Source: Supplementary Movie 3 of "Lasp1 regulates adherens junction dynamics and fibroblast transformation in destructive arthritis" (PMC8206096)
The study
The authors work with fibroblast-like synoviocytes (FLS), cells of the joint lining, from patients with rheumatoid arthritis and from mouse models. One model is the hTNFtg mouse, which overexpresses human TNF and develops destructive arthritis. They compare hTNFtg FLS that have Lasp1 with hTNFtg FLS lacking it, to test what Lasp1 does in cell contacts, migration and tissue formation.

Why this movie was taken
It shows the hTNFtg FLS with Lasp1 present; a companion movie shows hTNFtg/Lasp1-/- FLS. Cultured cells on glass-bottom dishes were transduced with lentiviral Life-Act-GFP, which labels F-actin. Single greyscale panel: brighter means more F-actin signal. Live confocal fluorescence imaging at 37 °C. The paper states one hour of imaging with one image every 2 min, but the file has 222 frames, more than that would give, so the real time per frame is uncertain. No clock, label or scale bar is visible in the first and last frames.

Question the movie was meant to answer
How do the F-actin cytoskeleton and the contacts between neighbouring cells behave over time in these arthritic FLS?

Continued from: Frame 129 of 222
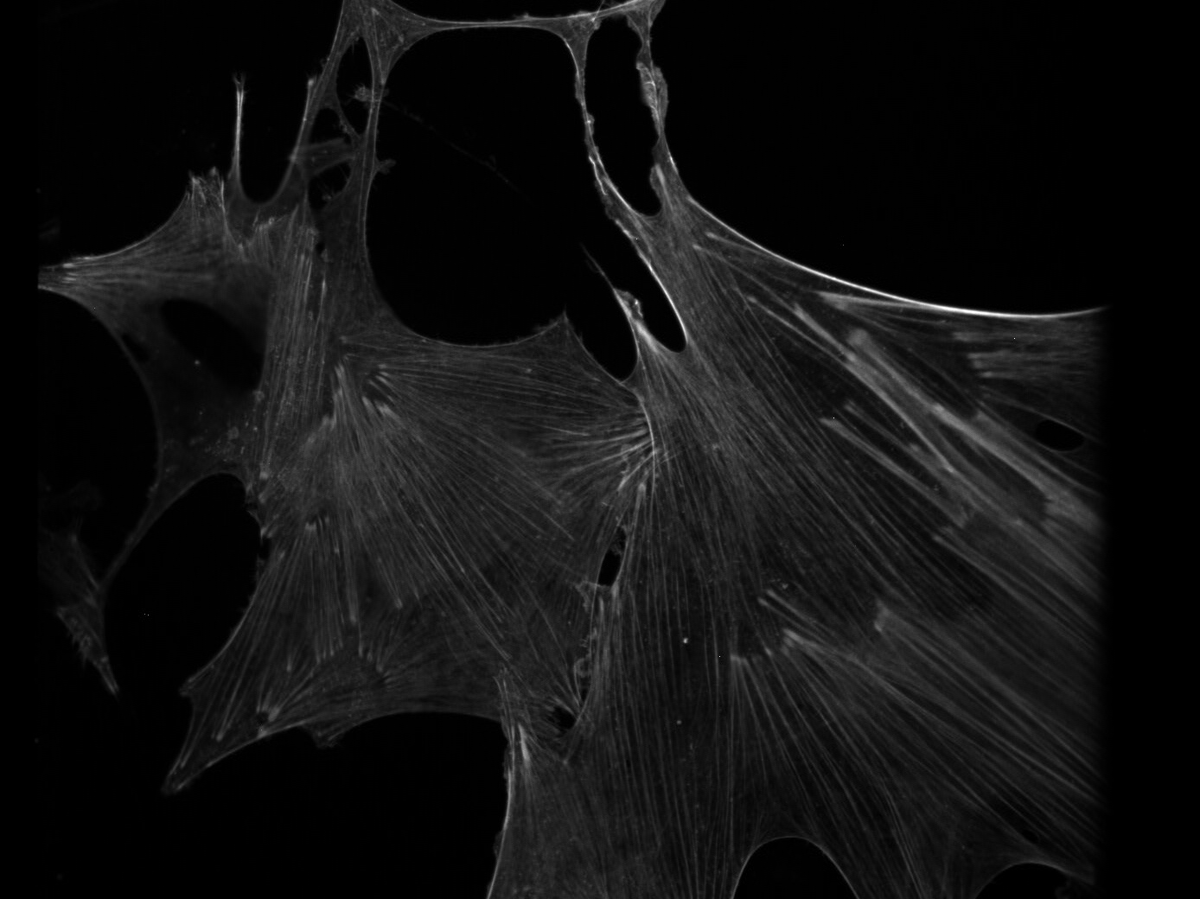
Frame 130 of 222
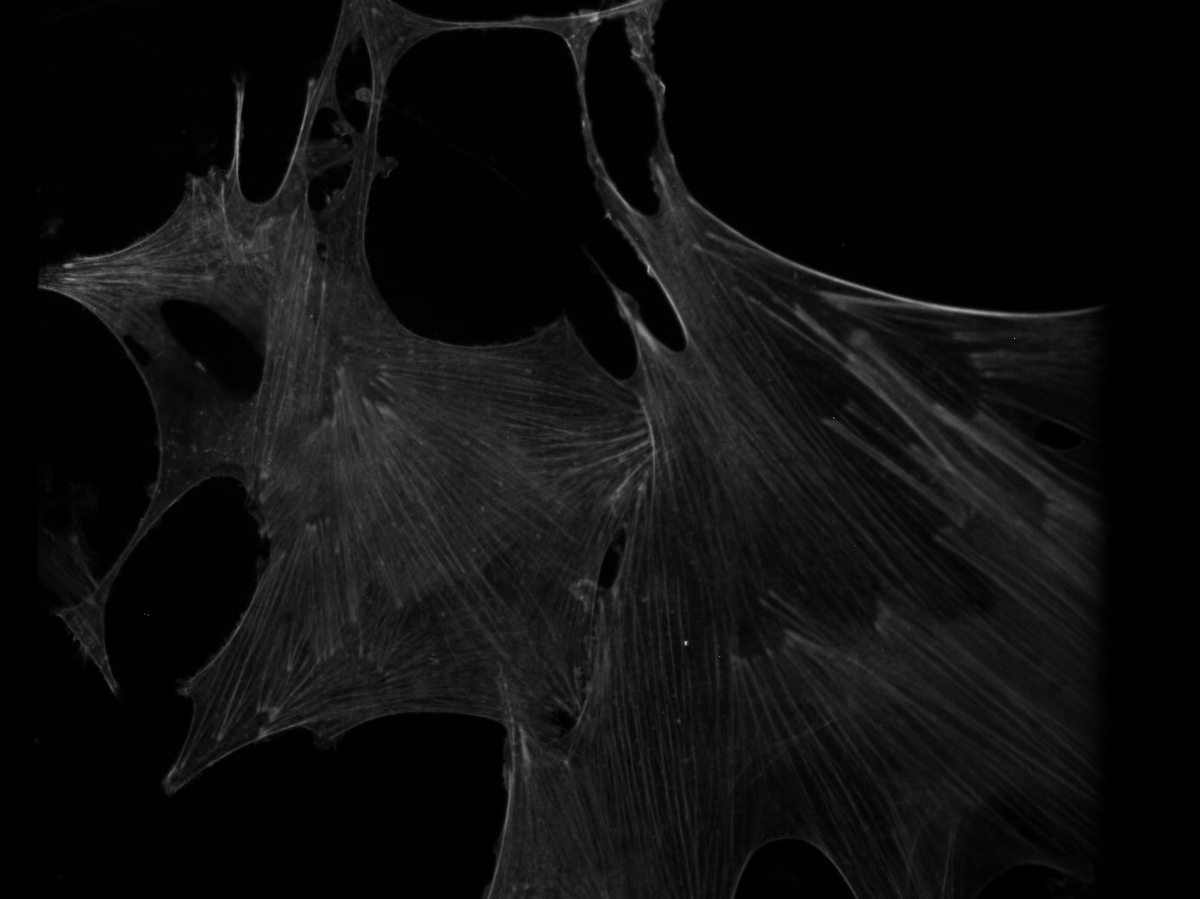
The synoviocytes keep their load-bearing layout over this single step, with no further recoil after the arm's release. The right-hand cell's free-edge arc, saddle and blunt bundle ends stay in place, so the inward creep I reported is too slow to register here.

Thin protrusions are still turning over. The folded tip of the arm's stub slims to a narrow spur, and the ruffle on the outer strand thins at its old site, while a rounder fold stands out beside the slit, probably an upper-surface ruffle. The slit stays open, and the tongue still meets the neighbour's border.

The arc and thick basal bundles dim together, while finer fibres emerge in the left cell and faint curved lines near the right-hand cell's lower margin. A small focus rise explains this better than lost tension or new assembly; the curved lines may be upper-surface actin or an overlapping cell's edge.

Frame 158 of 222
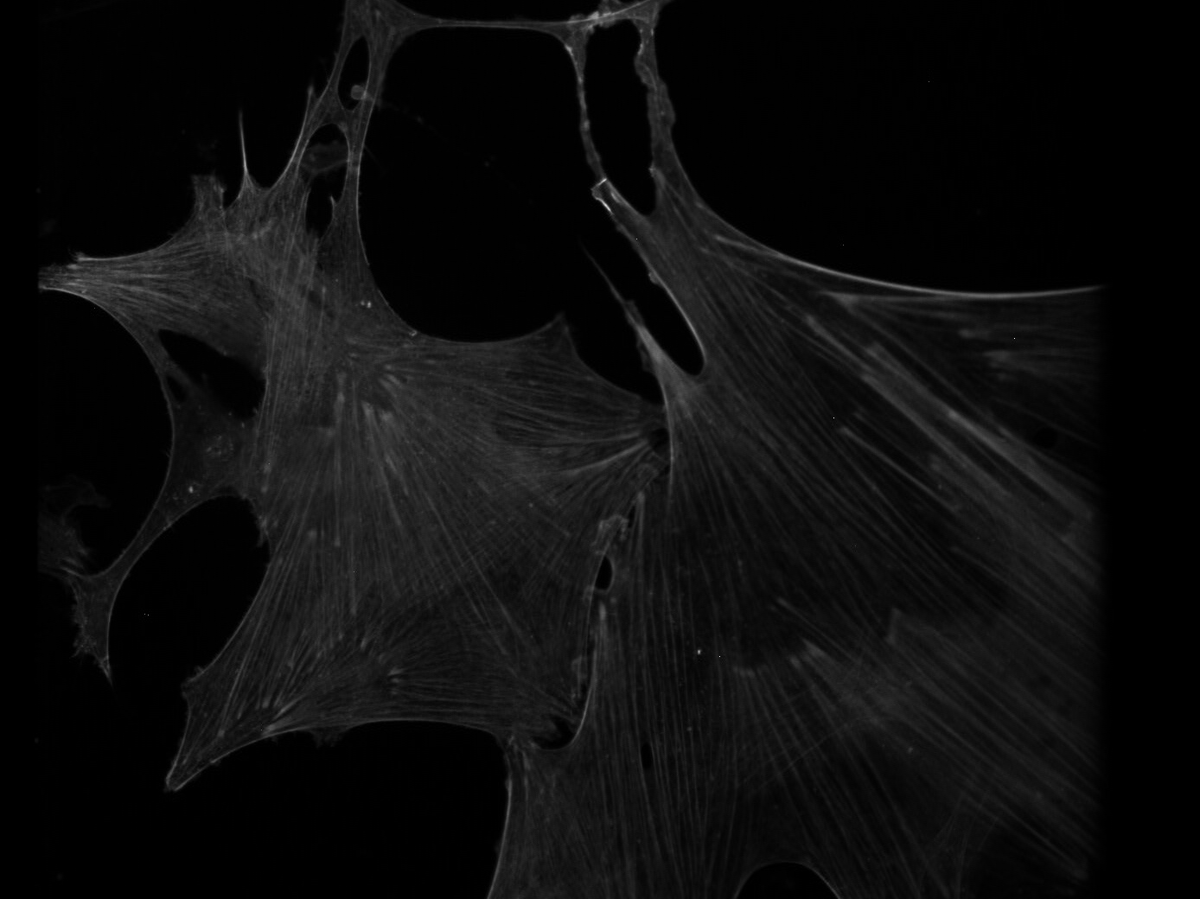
The right-hand synoviocyte is redistributing its area, drawing in at the contact while spreading along its open margins. The saddle sinks deeper again, and the border facing the left cell slides away, so a small dark gap opens at the tip of the left cell's tongue. Myosin tension is probably outpulling that link, although neighbouring bundle ends still reach the border.

The free-edge arc gains outward, fastest early on, and the arch in the lower margin shrinks. The inward creep I reported therefore did not last, which weakens my idea that load shifted to this edge after the arm's release.

The slit stays open through mid-interval, then a Life-Act-rich ruffle covers its upper part, leaving a small hole. The lower notch widens behind a smoother edge, so the contact still isn't steadily sealing.

The leftmost cell's outer margin draws farther inward as its large hole narrows. A folded crest forms at the inner strand's root. Late dimming is probably focal.

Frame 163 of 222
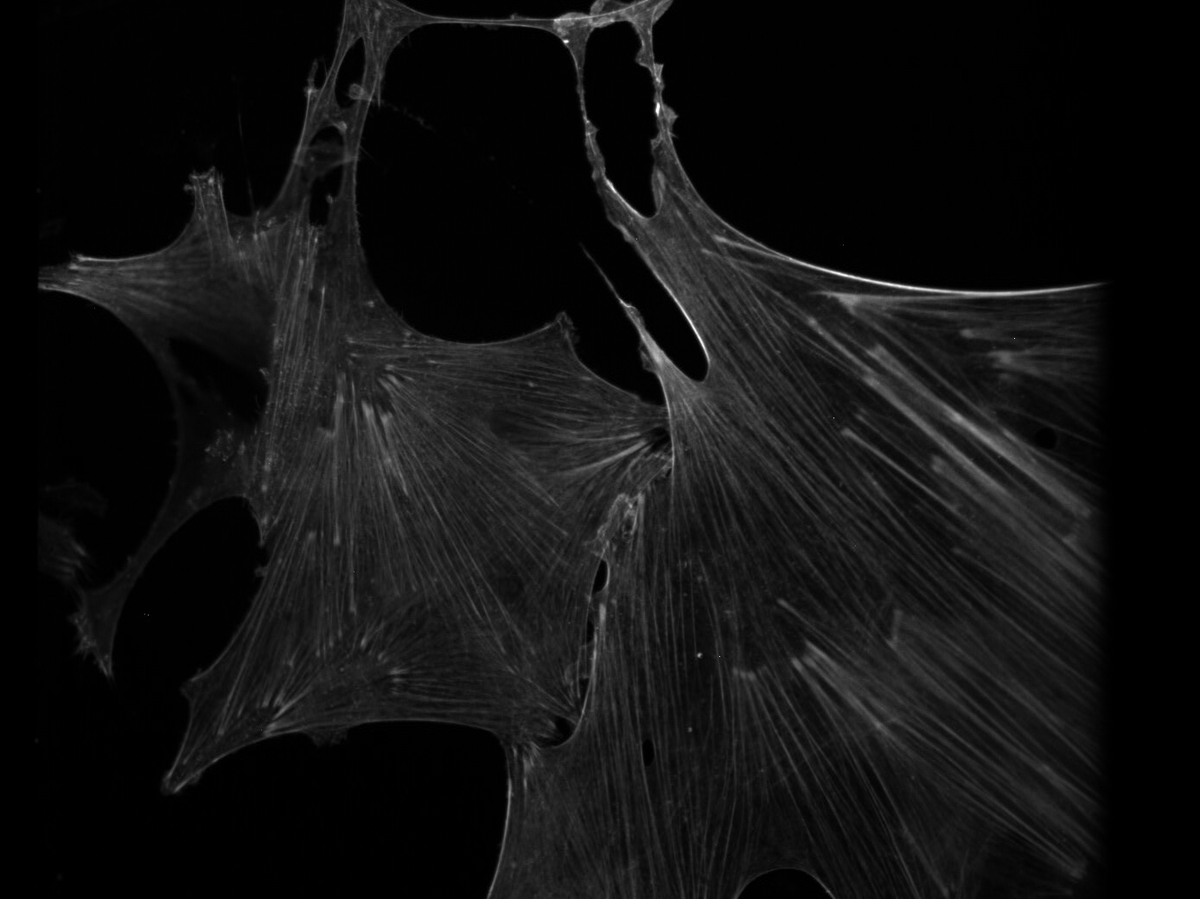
The synoviocytes keep their contractile framework nearly fixed while thin protrusions turn over around it. At the root of the right-hand cell's inner strand, the folded crest shrinks within one frame and is gone by the next, leaving a smooth actin-lined margin. It was therefore probably an unanchored ruffle, dismantled or drawn back by retrograde flow. Small Life-Act-rich folds keep changing along the outer strand, ending in a spiky tuft. The saddle sinks only slightly, and the free-edge arc holds, so contraction and anchorage are again close to balanced.

At the contact, the ruffle covering the slit's upper part persists and ragged actin shifts below the tongue, but the small hole remains and narrow gaps show beneath it. This is cover rather than sealing.

Thick stress fibres sharpen together as the leftmost cell's thin margin and spike dim. Focus moving toward the glass explains both, supporting my focal reading of the earlier dimming.

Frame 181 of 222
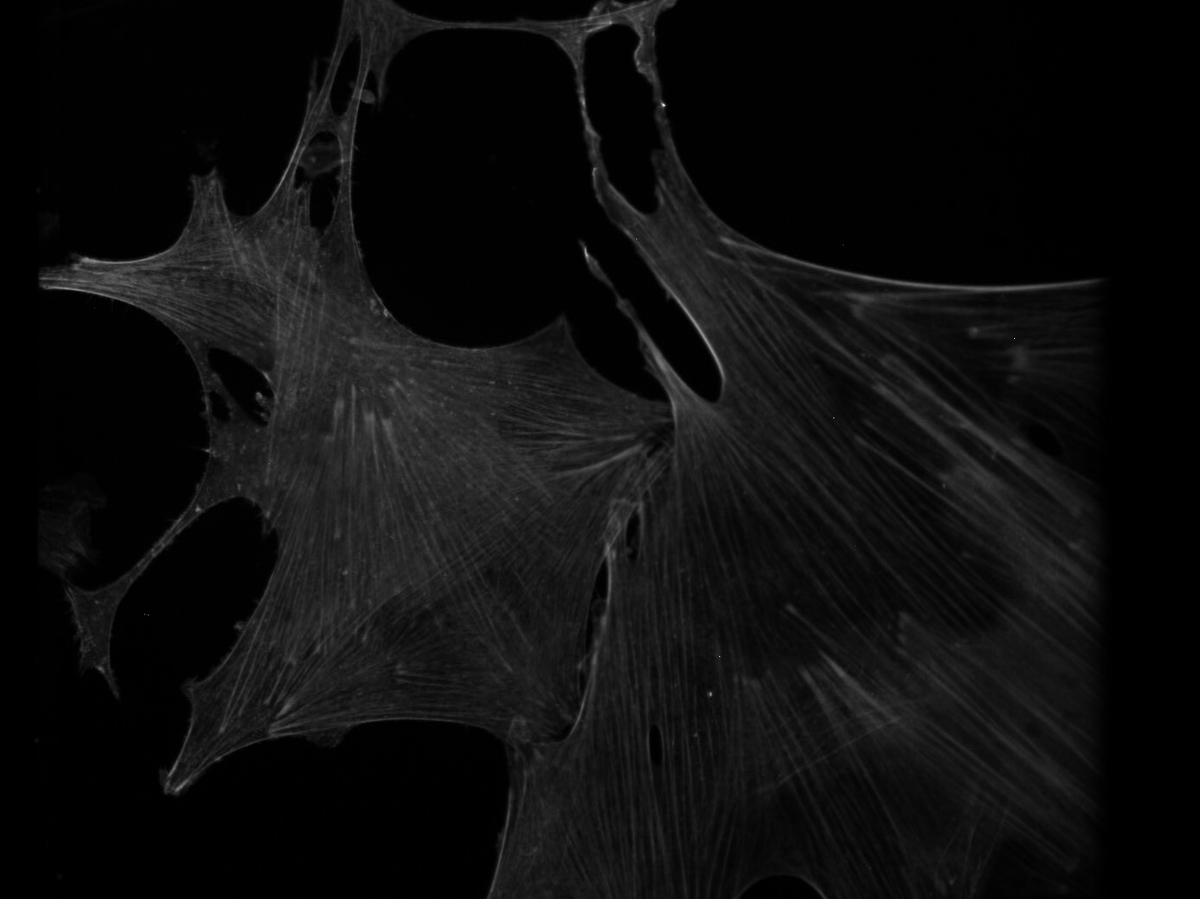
The right-hand synoviocyte keeps pulling away from its neighbour faster than the contact can heal. Its saddle sinks steadily, several blunt bundle ends slide deeper, and its free-edge arc gains slightly outward, consistent with myosin contraction at the contact and spreading along the open side.

At the contact, the slit's gaps merge into one long opening beside a cleaner Life-Act-lined edge, and a second hole appears just above it. This supports my view that the ruffle was only cover. The lower notch, by contrast, narrows beneath fine actin, while the tongue stays attached.

The arm's stub thickens outward along the thread ahead of it, its folded tip now reaching almost the thread's former end. Polymerisation is probably refilling the old track, though it has not reattached.

The leftmost cell's outer margin retracts markedly, its lower process thins to a strand, and its hole becomes sharply open beside torn-looking threads, so the earlier narrowing did not lead to closure. Late fading of stress fibres is probably a focus rise, which also sharpens these thin margins.

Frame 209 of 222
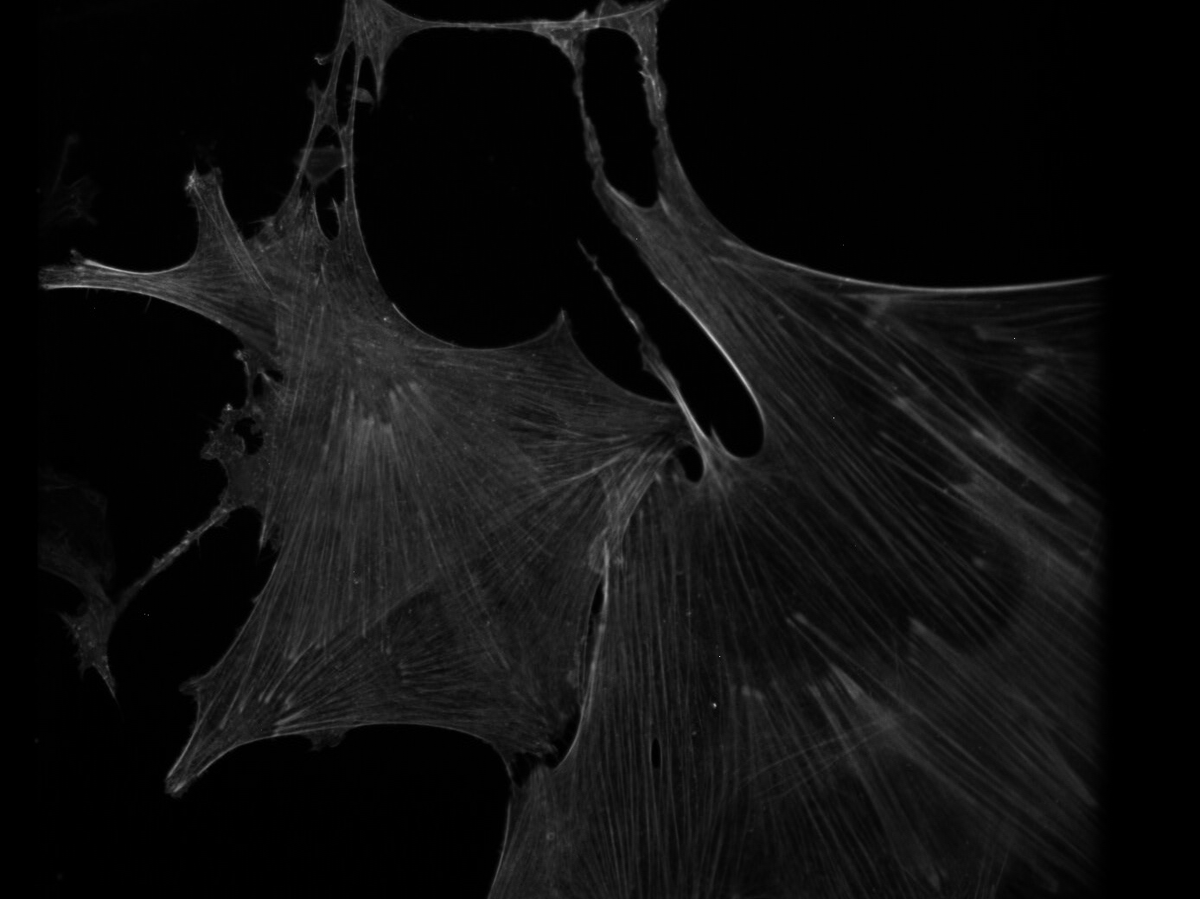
The right-hand synoviocyte keeps contracting, and its load is now funnelled through a narrow bridge. Its saddle sinks steadily, while the small gap at the tip of the left cell's tongue opens within the first third of the interval and grows into a rounded hole. Between them, the arm's base is drawn into a Life-Act-rich cord that still meets the left cell's upper margin. Myosin tension is probably concentrated there as neighbouring links fail. The arm's stub thins without extending, so the regrowth I suggested did not last.

Lower down the contact, a ruffled sheet early on covers the second hole, and the long slit shortens and narrows. The lowest notch reopens with ragged edges, so links are again lost and remade locally.

The leftmost cell's outer margin ruffles and crumples inward, but its hole does not break out: a thin, actin-lined rim keeps it enclosed while the hole shrinks to a slot, and a second, smaller opening nearer the margin also stays enclosed. Its lower process becomes a beaded strand. By contrast, the right-hand cell's lower arch fills in, so spreading continues away from the strained contact. Its main stress fibres and free-edge arc hold.

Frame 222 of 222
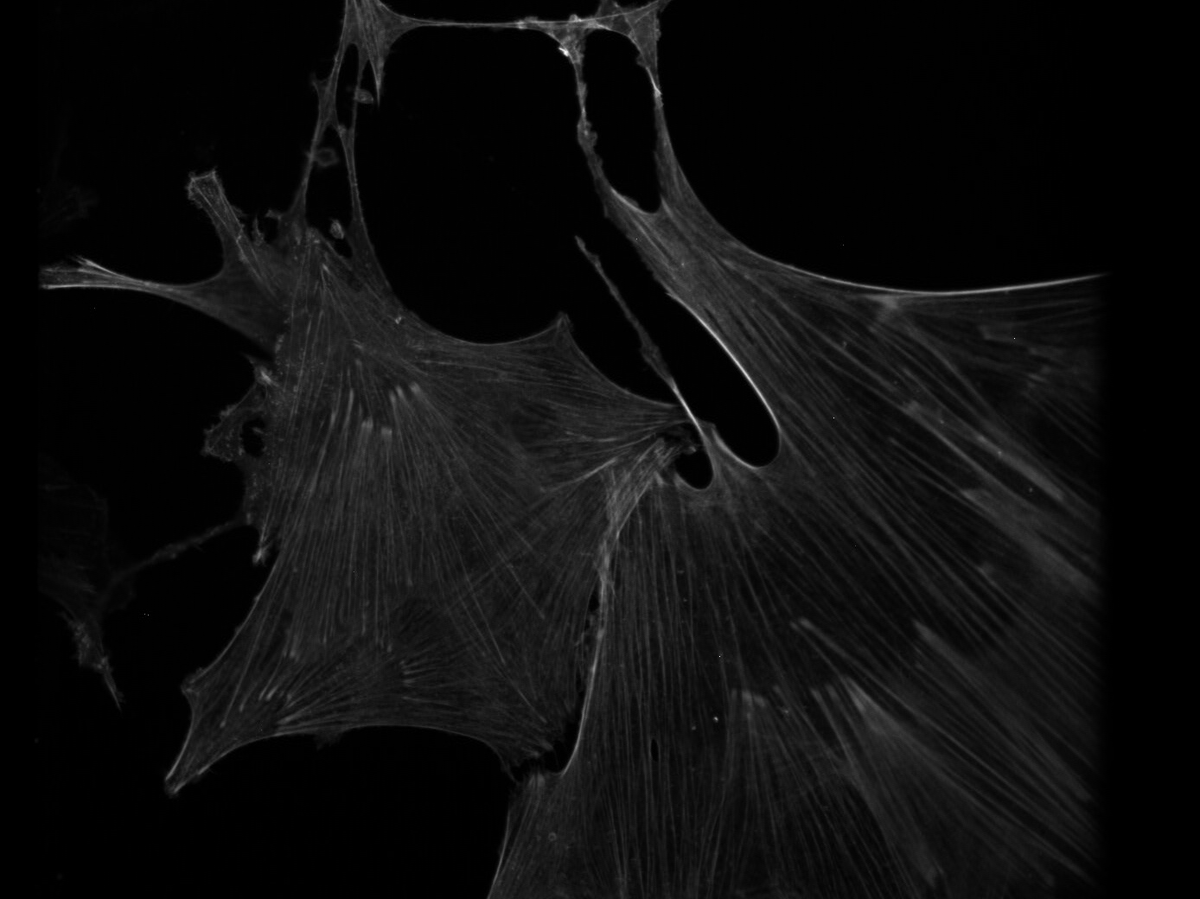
The right-hand synoviocyte ends the movie still pulling away, with its last upper link drawn finer. Its saddle sinks a little further while the hole at the tip of the left cell's tongue enlarges. Between them, the arm's base thins from a broad Life-Act-rich base to a taut cord, as expected if myosin tension is stretching a shrinking set of attachments. Frayed actin gathers where the tongue meets the hole. The arm's stub flares mid-interval, then dims without extending.

Ragged actin again crosses the long slit, leaving small gaps, and the lowest notch stays open. The leftmost cell splits along its margin: the slot-like remnant of its large hole closes, then around frames 217-220 the thin rim above it parts from the upper process, opening a wedge between them. The ragged patch below stays attached around its small enclosed hole, and the lower process fades to a faint thread.

Stress fibres and the free-edge arc largely hold, so here contacts were remade and lost around a durable contractile framework, without sealing. Lasp1's contribution cannot be judged from this movie alone.

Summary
These arthritic synoviocytes balance contraction, probably myosin-driven, against anchorage to glass and to each other. Stress fibres persist as bundles but are not static: those just behind the right-hand contact are swept deeper into the cell, mostly over the first 120 frames. Thin veils and ruffles, probably Arp2/3-driven, spread and collapse within a frame or a few (44–45, 89–90). Times are in frames because real time is uncertain.

A small upper-left cell crawls over its neighbour by frame 19, mostly stops by 40, rounds up in one frame (59–60) and is gone by about 64. The right-hand cell pulls its margin back from the contact throughout, yet its free-edge arc advances outward from about frame 20 to 110, dips back to 129, then advances again and levels off near 175. Its upper arm retracts quickly between about 110 and 122; by 209–222 its last upper link is a taut cord between two openings. The leftmost cell loses much of its spread area, its hole staying rimmed until the rim parts from the upper process at 217–220. Several apparent brightness changes are focal steps, falling on every fifth frame when they occur (5, 45, 90, 130, 160).

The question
The movie answers this partly. It clearly shows a durable but moving stress-fibre framework, with fast turnover only at thin edges. The right-hand contact stays linked but never fully seals: its slit and lower notch narrow and reopen (19, 26, 70, 85, 181, 209, 222), and its upper part gives way as tension draws it out. Its early comb of short bundles resembles the zipper-like contacts the authors describe, but thins by frame 40. The seam between the left cell and its larger neighbour loses its gaps (40–85), by sealing, overlap or loss of the row.

Actin alone cannot separate a junction from overlap, nor show cadherin or Lasp1. The companion movie without Lasp1 also shows stress fibres, ruffles and gapped contacts, so one field of each cannot settle Lasp1's effect; that needs quantification across many cells.

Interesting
1. Blunt bundle ends slide deeper into the right-hand cell over most of the movie (40, 85, 130). They could be sliding adhesions, or junctions with an unseen overlapping cell: in the authors' β-catenin movie of the same kind of cells, similar combs of short streaks carry β-catenin. The movement is clear; the cause is uncertain. Label β-catenin and paxillin together and colour neighbouring cells differently.

2. The left cell's seam closes while the right-hand contact reopens. The pulling direction may decide whether a link matures, but I have low confidence: there is one example of each, and the perinuclear puncta run as one cloud across the seam (frame 4), so it may be a wide overlap or even lie within one cell. Mark nuclei and membranes first, then image cadherin-11 with traction microscopy.

3. The released arm leaves a thread whose tip stays at the same place (122–222), while the saddle recedes far past it. A surviving glass adhesion could hold it and guide the brief thickening seen by 181. I am moderately sure it is anchored, less sure it guides regrowth. Label integrin there and cut the thread: recoil would show tension.

